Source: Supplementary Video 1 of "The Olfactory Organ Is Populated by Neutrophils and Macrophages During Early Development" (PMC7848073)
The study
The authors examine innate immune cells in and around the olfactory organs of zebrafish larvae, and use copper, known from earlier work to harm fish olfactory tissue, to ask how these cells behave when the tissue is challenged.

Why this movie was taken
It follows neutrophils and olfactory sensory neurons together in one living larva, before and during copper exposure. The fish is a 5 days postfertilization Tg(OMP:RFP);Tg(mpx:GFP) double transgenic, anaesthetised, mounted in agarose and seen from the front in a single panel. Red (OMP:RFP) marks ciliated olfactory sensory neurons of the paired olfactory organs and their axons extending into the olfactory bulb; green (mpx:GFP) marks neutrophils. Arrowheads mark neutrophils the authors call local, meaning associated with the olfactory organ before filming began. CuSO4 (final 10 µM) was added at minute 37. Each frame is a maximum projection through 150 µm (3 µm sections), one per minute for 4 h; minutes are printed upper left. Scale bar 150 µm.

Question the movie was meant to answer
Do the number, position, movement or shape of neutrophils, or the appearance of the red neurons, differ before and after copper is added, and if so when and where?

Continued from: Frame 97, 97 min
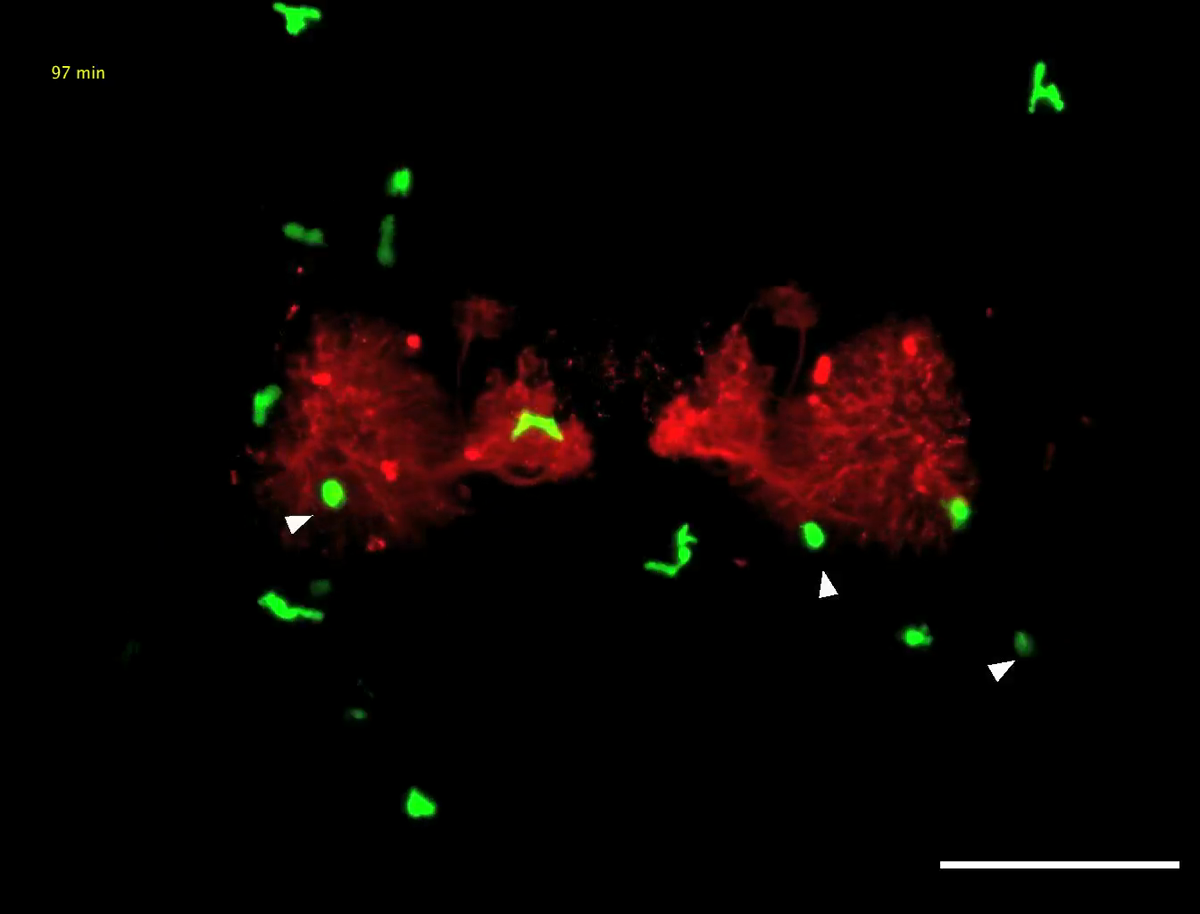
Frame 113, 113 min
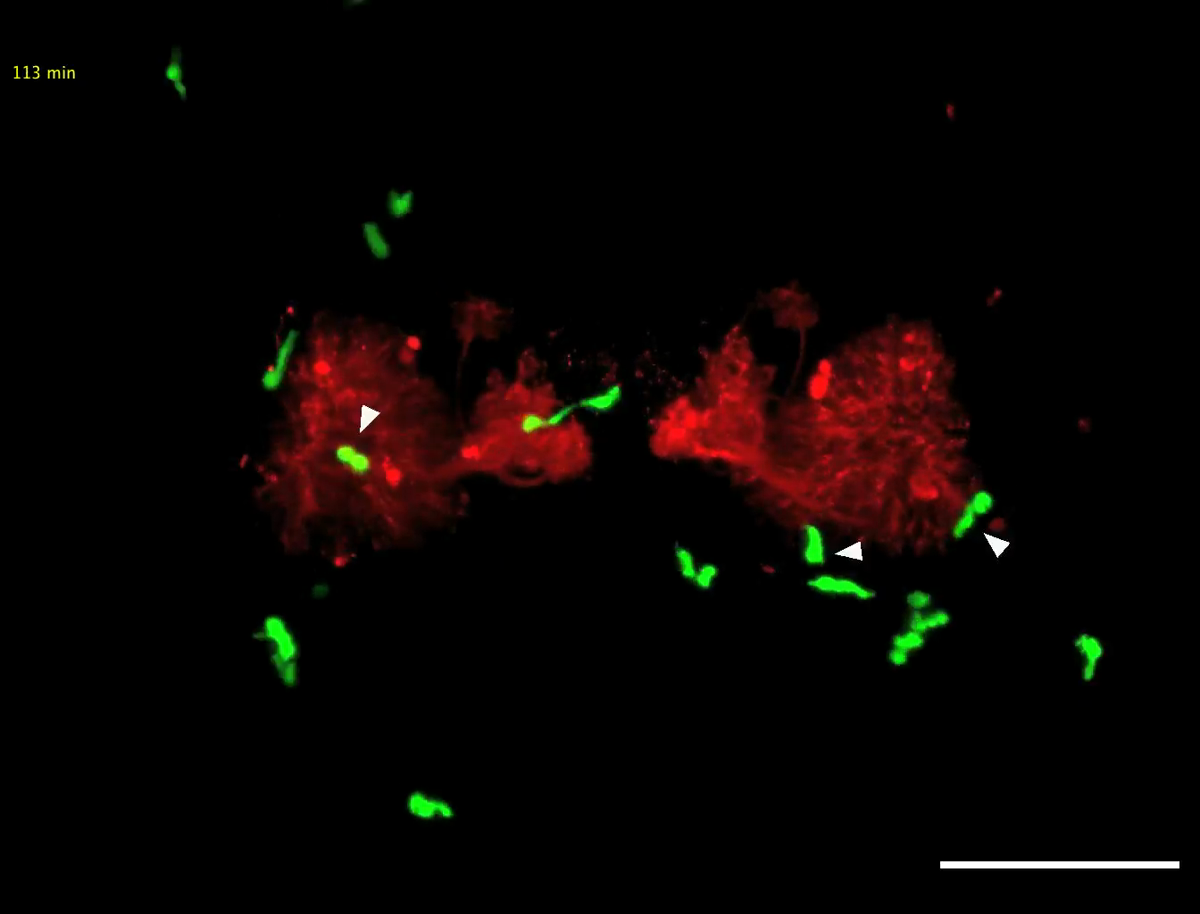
Just over an hour after copper, neutrophils are gathering along the opposite organ's ventrolateral border, and one makes the most directed approach yet. About six now lie within 60 µm of that organ, against two to four before copper. The newly arrowheaded cell covers about 100 µm in 5 min, overlaps the rosette's edge at 102–104 min, then backs to the ventrolateral margin and stays. Chemotaxis to injured tissue would look like this, though neutrophils made runs nearly as fast before copper. The earlier cell at that margin had already left ventrally, so its arrest, noted at 97 min, was brief. That cell crawls medially beneath the organ to lie close to the persistent local neutrophil, while a small cluster forms farther below from about 108 min.

The first organ's local neutrophil remains over the rosette, changing shape and drifting about 25 µm dorsomedially, but no comparable group joins it. The bulb cell leaves ventrally by 100 min; it or another climbs back by 110 min and stretches toward the midline.

An RFP body travels about 55 µm to the new arrival's side, probably carried by an unlabelled phagocyte. The neurons themselves begin to change: the first organ's RFP has dimmed by about a tenth after holding steady, and the opposite organ's radial dendrite pattern is coarser. Early injury is possible, while the axon bundles persist.

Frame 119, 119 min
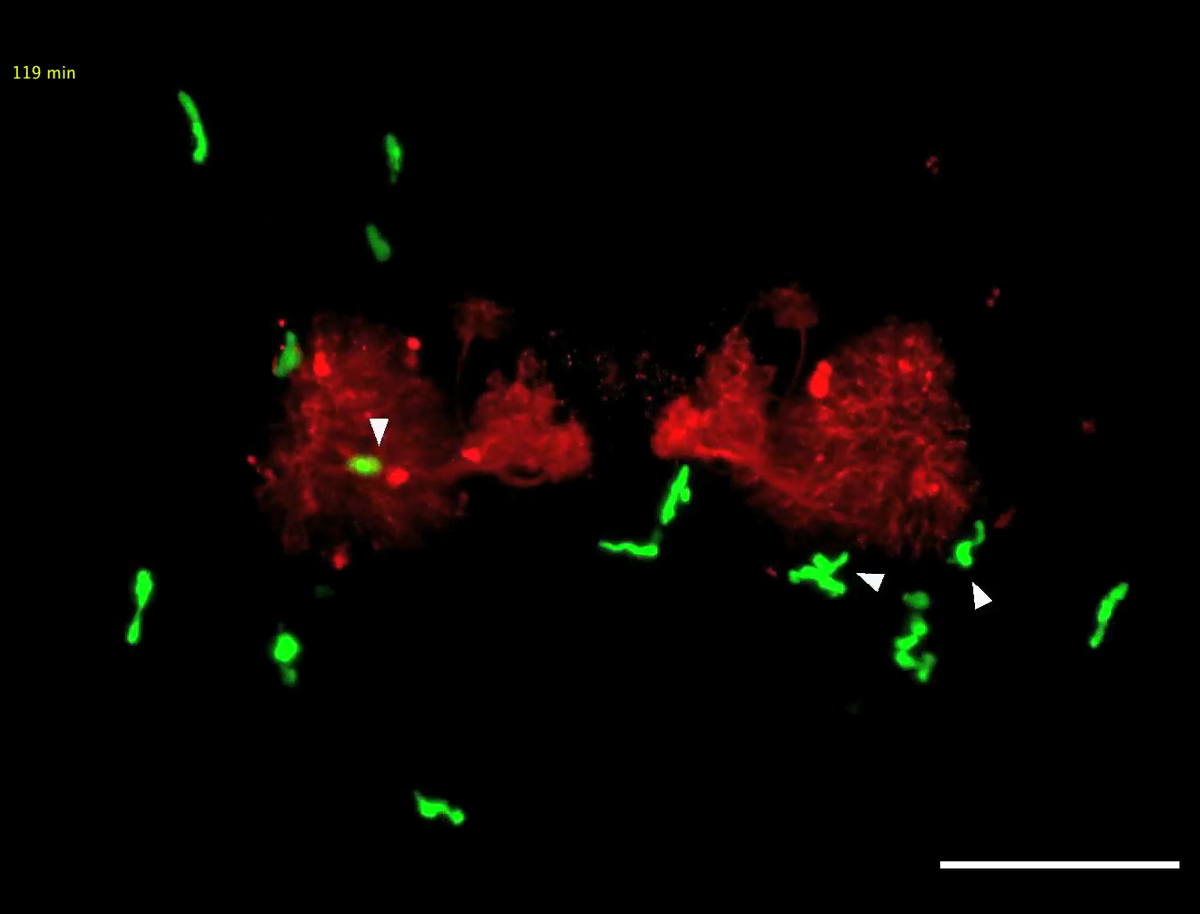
Eighty-two minutes after copper, the neutrophils are making more contact with one another beneath the opposite organ than with its epithelium. The persistent local cell meets its neighbour there at about 115 min, and the two stay entwined as a branched pair, drawn slightly ventrally off the margin. In zebrafish wounds, clustering neutrophils release leukotriene B4 that draws in others [PMC7372224], which could hold this pair and the cluster below, but chance encounters are also possible. The newly arrowheaded cell curls, thins and slides about 20 µm ventrally from 116 min without taking the adjacent RFP body, so its arrest at the epithelium, noted at 113 min, was short.

The bulb neutrophil crosses the midline at roughly 25 µm/min, pauses over the opposite axon terminals around 115–117 min, then leaves ventrally to near another cell, again suggesting transit. Over the first organ, the local cell rounds up beside an RFP body without clear uptake, while a new neutrophil surfaces farther ventrolaterally. The radial dendrite pattern stays coarser than before copper in the opposite organ, and the first organ's RFP remains dimmer; axon bundles are intact.

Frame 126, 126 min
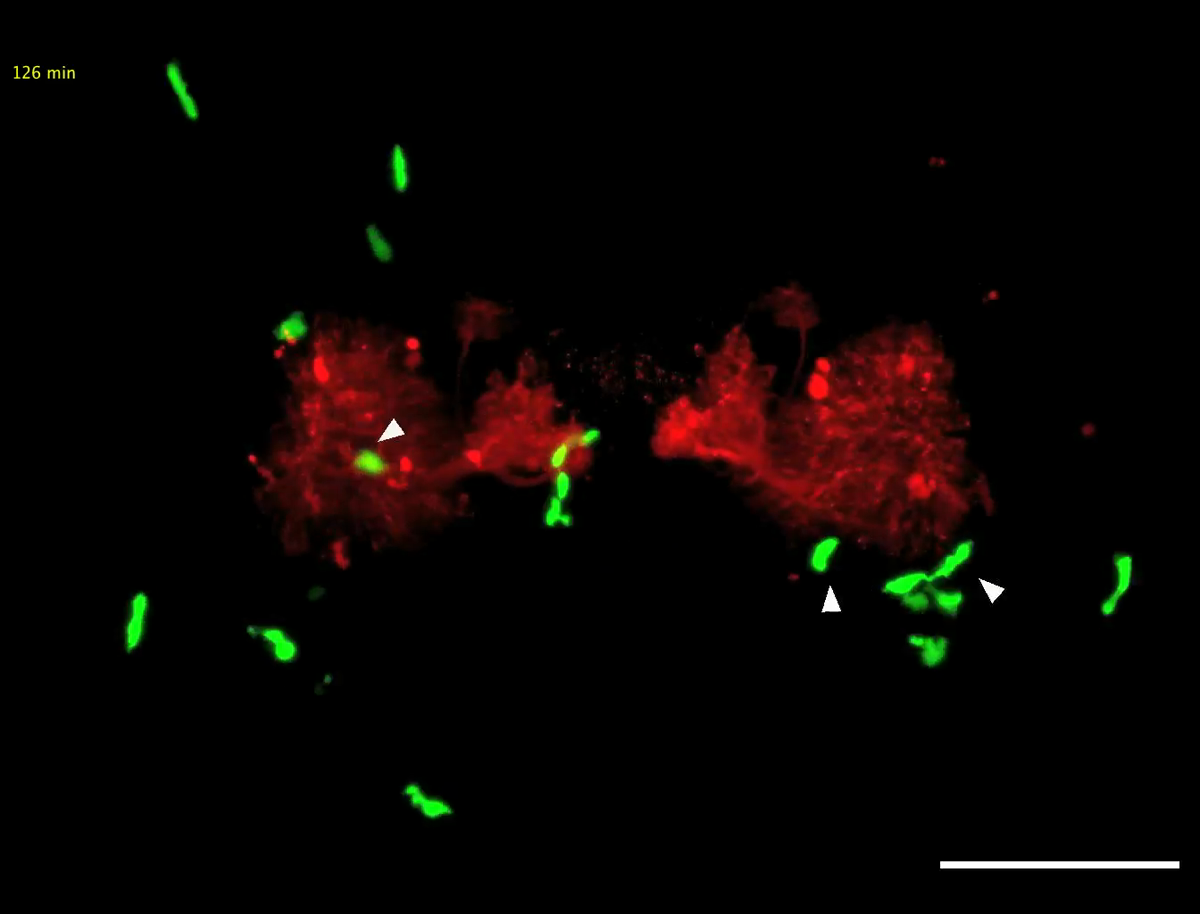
Almost an hour and a half after copper, the neutrophil grouping beneath the opposite organ is reorganising and lying closer to the epithelium. The entwined pair was brief: its neighbour stretches ventrolaterally from 120 min, separates by 124 min and crawls about 50 µm into the cluster. The freed local cell rounds up, then elongates back toward the organ's ventral edge. By 126 min the newly arrowheaded cell extends ventromedially to touch the neighbour, linking the margin and cluster. This supports local attraction, perhaps relayed between neutrophils, but the cells remain largely outside the RFP-labelled neurons.

Two neutrophils near the midline line up at 120 min, part by 121 min, then climb one after the other onto the first bulb, the follower averaging roughly 10 µm/min. Following could reflect a shared path or signalling between them; earlier bulb visits were transient.

The first organ's local cell stays compact beside RFP bodies, without clear uptake. The first organ's neurons are about 15% dimmer than before copper, and both rosettes have lost some of their fine radial streaking, as expected if dendrites are being injured. Bleaching adds to the dimming but should not have waited until after 100 min.

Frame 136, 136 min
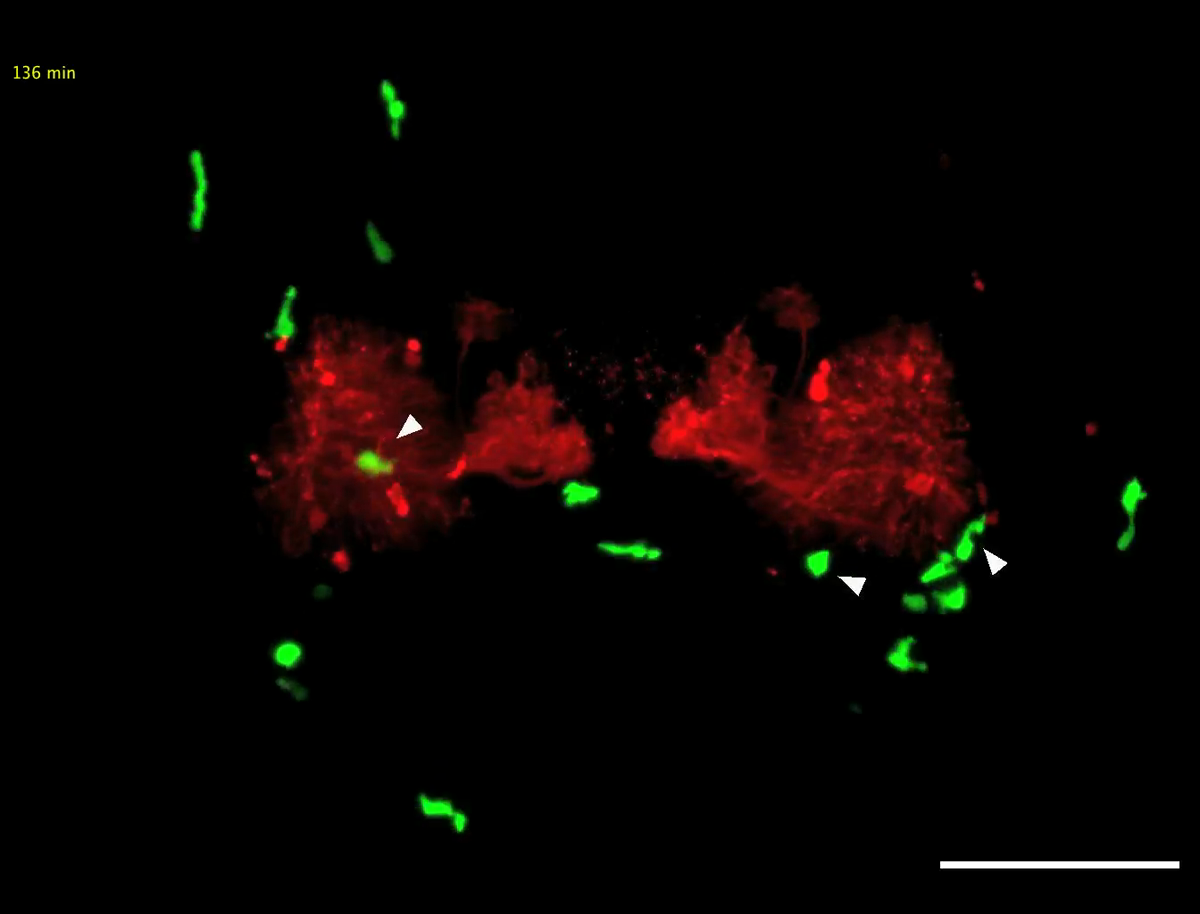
Nearly 100 minutes after copper, attraction seems concentrated at the opposite organ's ventrolateral border, where neutrophils stay and tighten against the margin. The newly arrowheaded cell breaks its link with the neighbour by 129 min, then stretches dorsolaterally along the epithelium's edge. The neighbour follows about 20 µm and nearly rejoins it by 136 min, fitting a shared attractant or relay. The others stay below, while the persistent local cell rounds up, so this is retention more than new influx; a further neutrophil even climbs past that organ's lateral side at about 16 µm/min without turning in.

The bulb pair again only transits: the leader bunches over axon terminals at 128–129 min, both are off the bulb by 131 min, and one crosses below the midline toward the opposite side at roughly 11 µm/min.

At the first organ's dorsolateral margin, a neutrophil stretches repeatedly around RFP bodies without carrying them off, probably sampling debris. Another descends laterally about 65 µm, but a third moves away dorsally. The local cell stays put as an adjacent RFP body elongates and shifts ventrally. Rounded RFP bodies at this organ are becoming larger and more numerous while the surrounding neurons stay dimmer than before copper, consistent with debris collecting as cells are injured.

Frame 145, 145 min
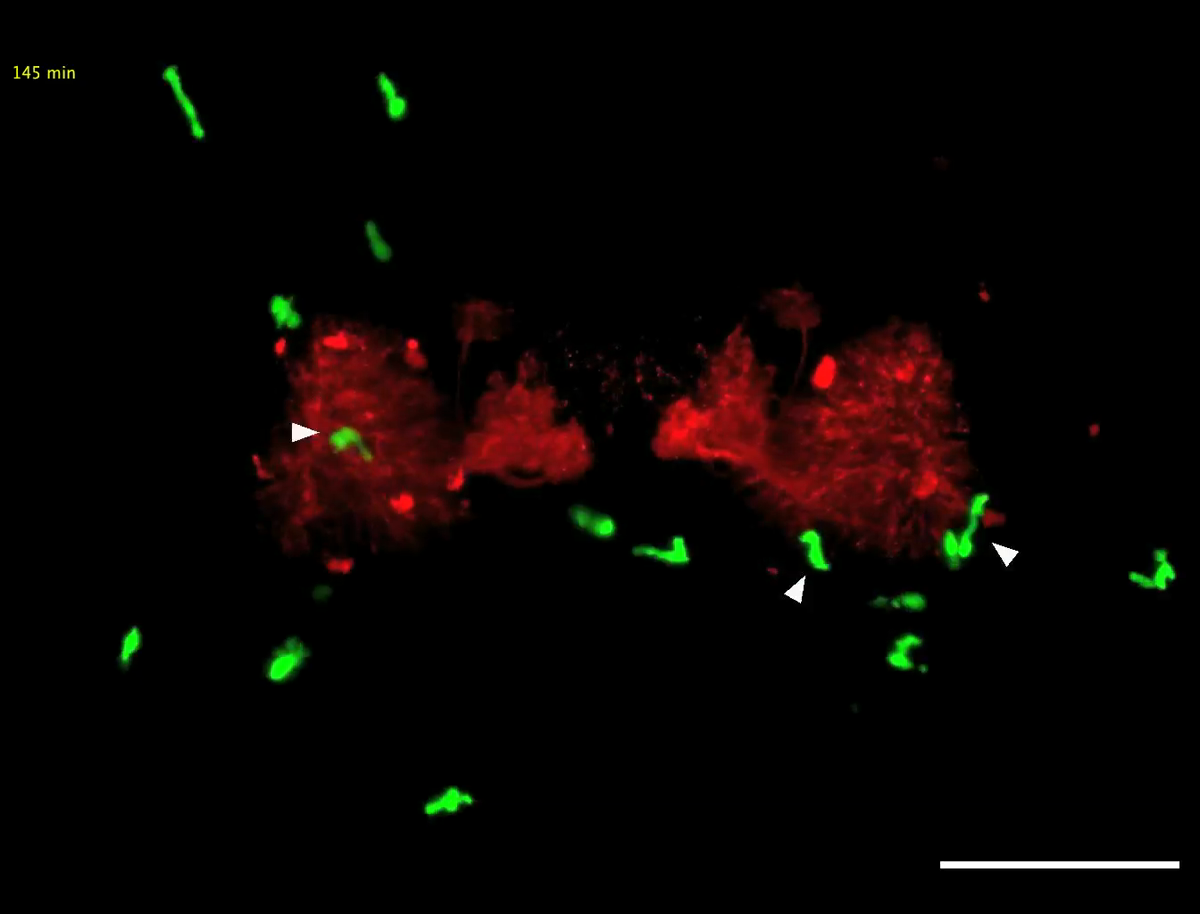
By 108 min after copper, two neutrophils have closed up against each other at the opposite organ's ventrolateral edge, strengthening the case for local retention there. The neighbour climbs alongside the newly arrowheaded cell by 139 min; they overlap almost indistinguishably through 143 min, then resolve as two adjacent bodies at 145 min, one stretching dorsally beside an RFP body. The persistent local cell elongates from 141 min to touch the ventral epithelium. A shared tissue cue or neutrophil relay could explain this, but below them one cell dims and another barely moves, so the cluster does not advance as a whole.

Elsewhere patrol continues: the midline pair meets and parts, while the cell that descended laterally reverses dorsally, reaching about 17 µm/min. The first organ's local cell creeps about 20 µm dorsolaterally over the rosette, and the dorsolateral sampler leaves its RFP body behind. Large rounded RFP bodies persist in and around a dimmer, coarser first rosette. They may be dying neurons or their debris inside macrophages, since neutrophils are not taking them up.

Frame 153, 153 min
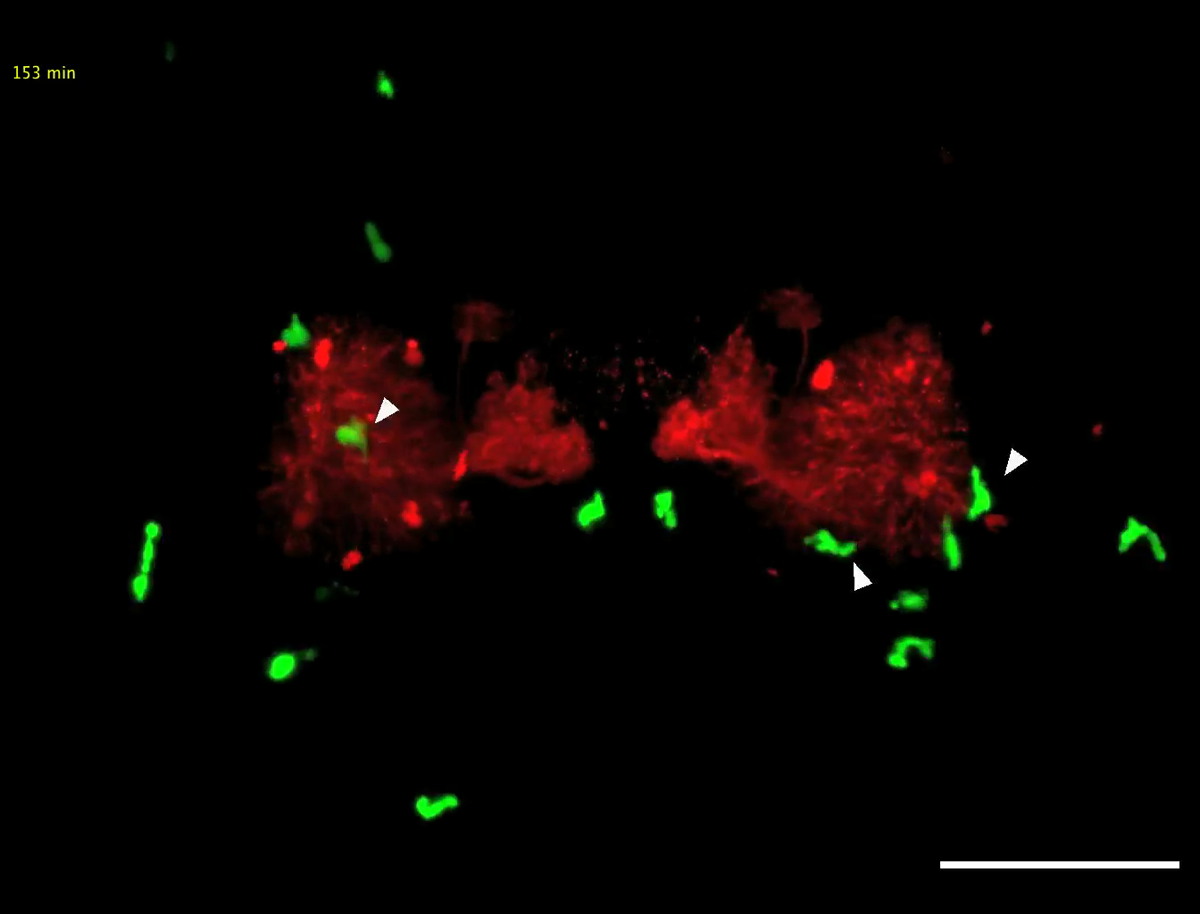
Nearly two hours after copper, the neutrophils at the opposite organ are holding its ventrolateral border individually rather than as a clump. The closed-up pair comes apart by 149–150 min: the newly arrowheaded cell creeps about 20 µm dorsally along the lateral edge, passing an RFP body without removing it, while its neighbour stretches but stays on the margin. The persistent local cell rounds up, then flattens lengthwise along the ventral edge from 149 min. Continued edge contact after separation favours a tissue cue over neutrophil-to-neutrophil adhesion, though confinement by tissue boundaries could look similar. The two cells below only change shape, so the cluster still does not advance.

At the first organ, the local cell reaches laterally over the rosette at 148–150 min and retracts, while the dorsolateral sampler returns about 15 µm toward RFP bodies, so its departure was brief. A lateral cell climbs dorsally about 50 µm, and one midline cell stretches to the opposite bulb's ventral edge. The first organ's neurons are now almost a fifth dimmer than before copper, with the opposite organ's changing less in brightness than in radial pattern; axon bundles remain continuous.

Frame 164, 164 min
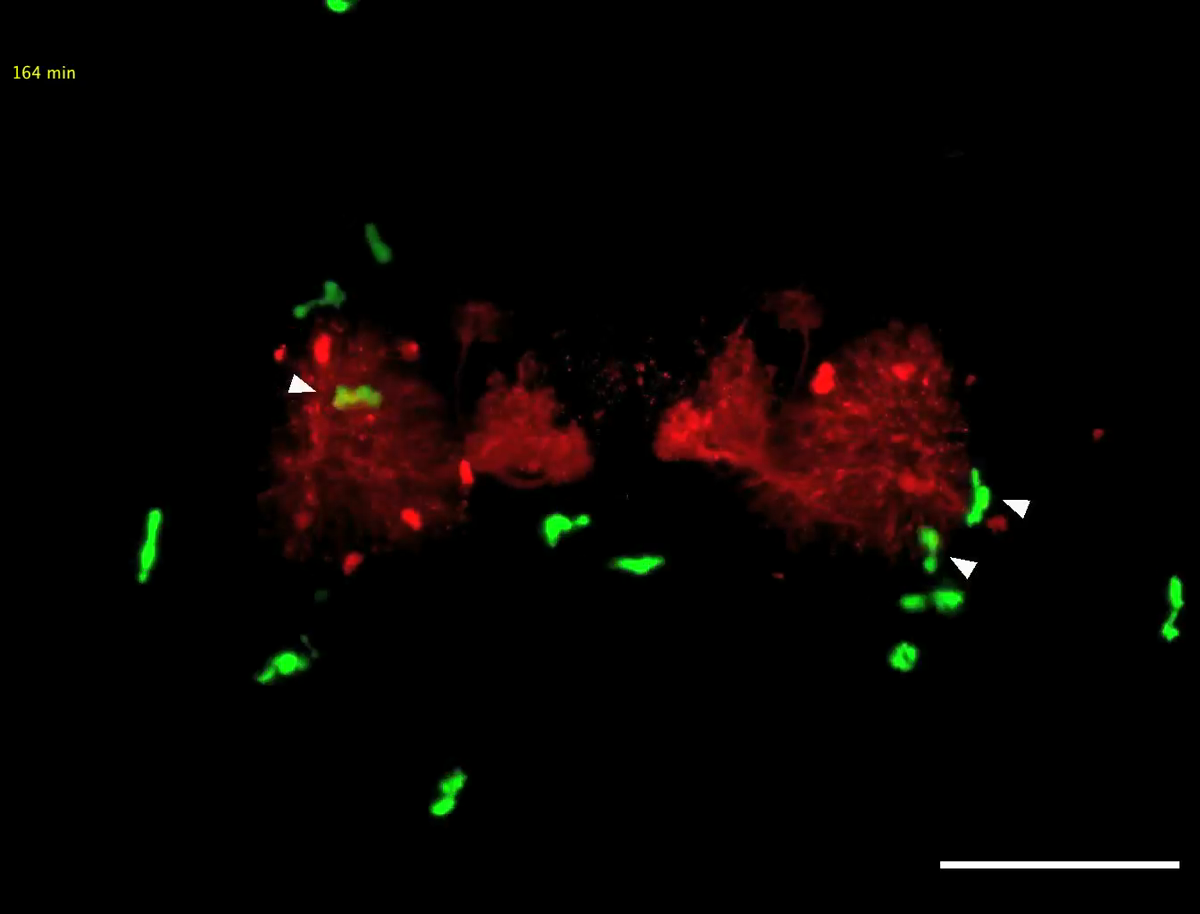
Just over two hours after copper, neutrophils are exchanging places at the opposite organ's ventrolateral border, so the site stays occupied while individual cells come and go. The neighbour rounds up and dims from 155 min, probably sinking deeper. A body then brightens beside the upper cell below the organ by 164 min, likely the same neutrophil about 35 µm ventrally, which weakens the 153 min picture of each cell holding the border. Meanwhile, the persistent local cell slides laterally about 60 µm, fastest before 157 min at roughly 9 µm/min, dips ventrally at 162 min, then reaches back onto the ventrolateral edge. The newly arrowheaded cell stays. This fits a persistent local attractant, but not net influx, as a more lateral neutrophil moves away.

The first organ's local cell creeps about 25 µm dorsally over the rosette, while the dorsolateral sampler leaves its RFP bodies again. The midline pair draws close, then parts beneath the bulbs. Both rosettes keep dimming and rounded RFP bodies stay prominent, but their outlines and axon bundles remain, so any copper injury is partial.

